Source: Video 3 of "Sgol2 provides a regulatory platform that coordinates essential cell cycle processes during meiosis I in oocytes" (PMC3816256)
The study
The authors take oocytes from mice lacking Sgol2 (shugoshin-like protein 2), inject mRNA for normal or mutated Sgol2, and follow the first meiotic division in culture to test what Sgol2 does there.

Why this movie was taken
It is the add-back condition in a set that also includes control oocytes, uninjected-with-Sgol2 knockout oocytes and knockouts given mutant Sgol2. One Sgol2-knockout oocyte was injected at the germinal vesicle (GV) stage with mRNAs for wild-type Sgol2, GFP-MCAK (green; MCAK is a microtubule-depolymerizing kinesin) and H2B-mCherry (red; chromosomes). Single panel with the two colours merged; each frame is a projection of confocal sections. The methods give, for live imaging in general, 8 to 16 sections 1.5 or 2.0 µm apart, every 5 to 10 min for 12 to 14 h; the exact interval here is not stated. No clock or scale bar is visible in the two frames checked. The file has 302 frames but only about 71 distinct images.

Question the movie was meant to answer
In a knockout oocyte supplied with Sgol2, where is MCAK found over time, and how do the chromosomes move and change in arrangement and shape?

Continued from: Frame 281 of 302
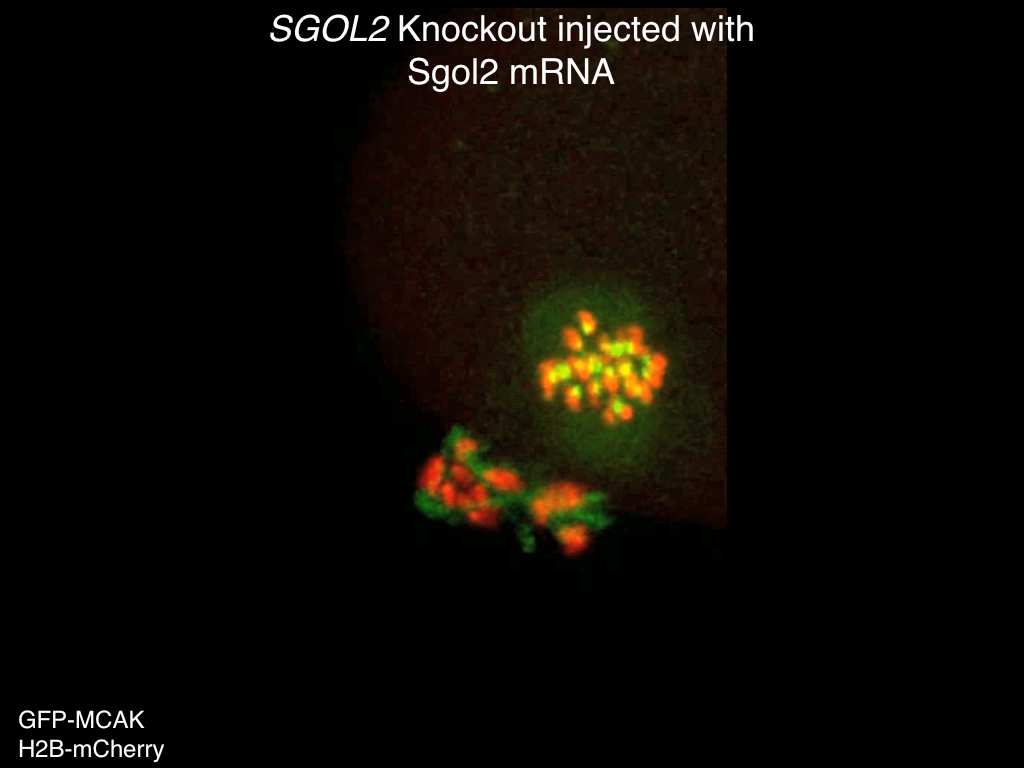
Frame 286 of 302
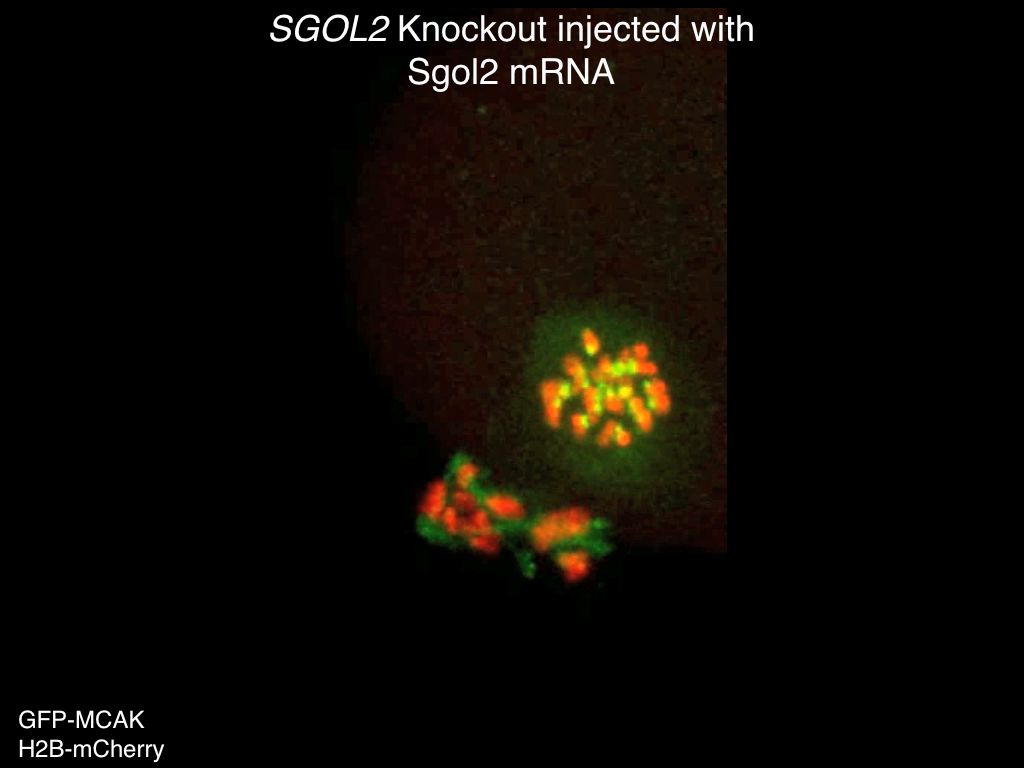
The oocyte's dyads remain on the meiosis II spindle, which has probably tipped partway back toward end-on. The uneven band has opened slightly into a rounder rosette, with wider gaps between chromosomes and GFP-MCAK foci again mostly facing inward from the outer arms, while the MCAK haze surrounds the array more evenly instead of extending to two sides. Most dyads keep their neighbours, so the spindle is probably turning as a unit. This reversal makes steady congression a weaker explanation for the earlier narrowing, though slight loosening of the array could contribute.

At the edge nearest the polar body, two short arms diverge from close MCAK foci, a possible dyad with sisters still joined. No two-set separation appears, consistent with maintained centromeric cohesion and, if alignment is complete, with metaphase II arrest.

The polar body remnant keeps its ragged shape and chromosome arrangement, supporting its death. It shifts together with the oocyte, so that displacement is drift.

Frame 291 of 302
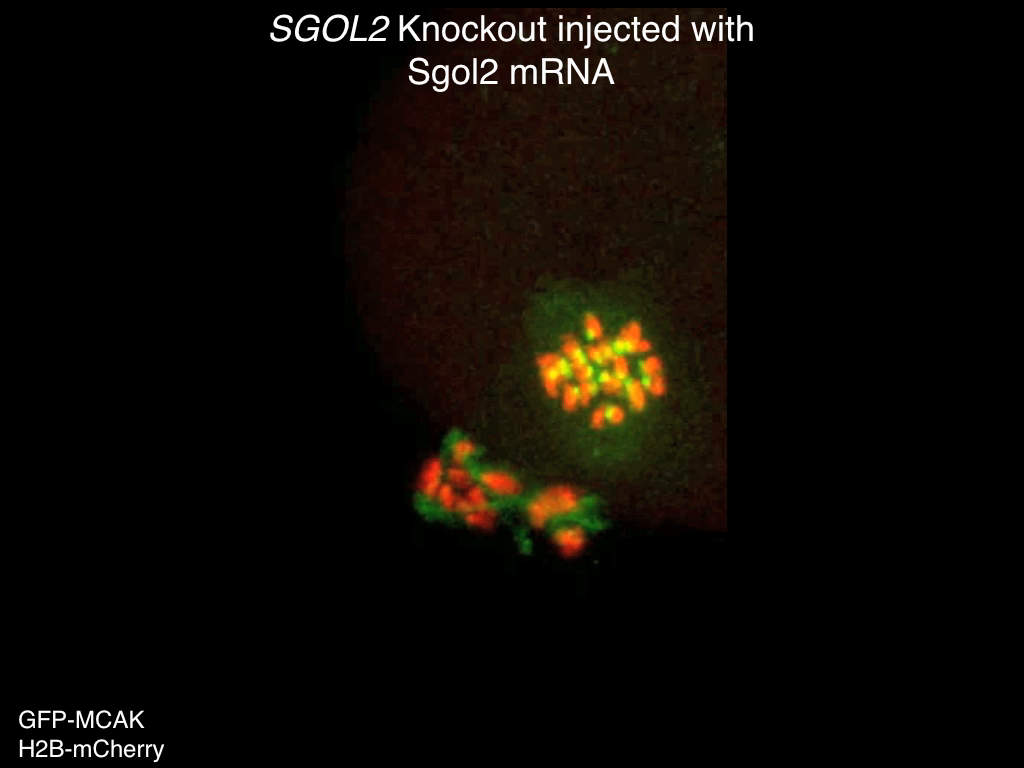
The oocyte holds its dyads on the meiosis II spindle, with small rearrangements but no sister separation. The rosette keeps its size and most of its neighbours, and GFP-MCAK foci still lie mainly inside the outward-pointing arms, so centromeres continue to be restrained while the spindle turns slightly or individual dyads adjust. The dyad that stood out farthest from the polar body is now closer to its neighbours.

At the edge facing the polar body, the pair of arms noted before now forms a clearer arch around one central MCAK focus and stands more apart from the array. Less overlap makes this a better candidate for sisters joined at their centromere, as protection by restored Sgol2 predicts, although two touching dyads remain possible. The MCAK haze is somewhat dimmer and again favours two opposite sides, which fits slight spindle tilt or a change in focus better than MCAK loss, since the foci persist.

The dead polar body remnant is unchanged and drifts together with the oocyte.

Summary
Meiosis I must separate homologous chromosomes while keeping sisters joined at their centromeres. Real times are unknown, so I use frame numbers. This knockout oocyte, supplied with Sgol2, began with an apparent germinal vesicle (frame 1), condensed its chromosomes and loaded MCAK onto them by frame 41. Bivalents stretched and formed a plate by 79. One then strayed toward a pole (118–156) while the spindle moved to the cortex, and it returned before homologues separated (171). The loss of MCAK foci coincided with anaphase, and MCAK then concentrated at the narrowing neck (180–190), probably on midbody microtubules. Foci returned in the polar body by 195 and in the oocyte by 199. The oocyte's chromosomes individualized (204–219) and formed a lasting rosette from 228, probably a metaphase II plate seen near end-on, without splitting again. The polar body's chromosomes stayed scattered until it collapsed abruptly at about 262. Dyad-like shapes and about 20 MCAK foci in the rosette are consistent with Sgol2-dependent cohesin protection.

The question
MCAK marks probable centromeres in meiosis I (41–156) and the spindle region from 79. It loses its chromosomal foci at anaphase (171), appears at the neck (180–190), then reloads (195–204) and stays through the oocyte's rosette (233, 291). Bivalents congress, stretch, realign imperfectly and split into two sets. The study's other movies, one oocyte each, sharpen this. Without added Sgol2, the knockout forms a MCAK spindle haze and a neck band but no clear chromosomal foci; the control has foci, apparently fainter than here. Sgol2 is therefore probably needed for the foci but not the haze, as reported for MCAK loading in mouse spermatocytes [PMC2652116]. The knockout and control movies end before meiosis II, so they do not test cohesion. With the N54A mutant, MCAK foci form, but the oocyte ends with more, smaller, scattered bodies instead of this rosette, suggesting that MCAK loading and cohesion are separable. More oocytes and chromosome spreads are needed for proof.

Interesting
1. The stray bivalent kept MCAK foci and rejoined the array shortly before anaphase. It may have corrected a wrong attachment, and its return may have let the checkpoint release. Excess centromeric MCAK might also have caused the straying, since surplus MCAK delays congression in mitotic cells [PMC11870468]. Moderate confidence in the return, low in either cause; spindle tilt contributes. Test: track kinetochores, microtubules and Mad2 in 3D across several MCAK and Sgol2 doses.

2. MCAK left chromosomes around anaphase and reloaded in the polar body apparently before the oocyte. Changing Cdk1 or Aurora activity could set this cycle. High confidence in loss and return, low in their order, because focus varied. Test: image Sgol2 with MCAK at shorter intervals, using kinase inhibitors.

3. The polar body's chromosomes reloaded MCAK but never aligned, before it deformed and collapsed. Centromere loading may not require a working spindle. High confidence in scattering and collapse, low in spindle absence. Test: label microtubules and membrane, and compare uninjected or less-illuminated oocytes.

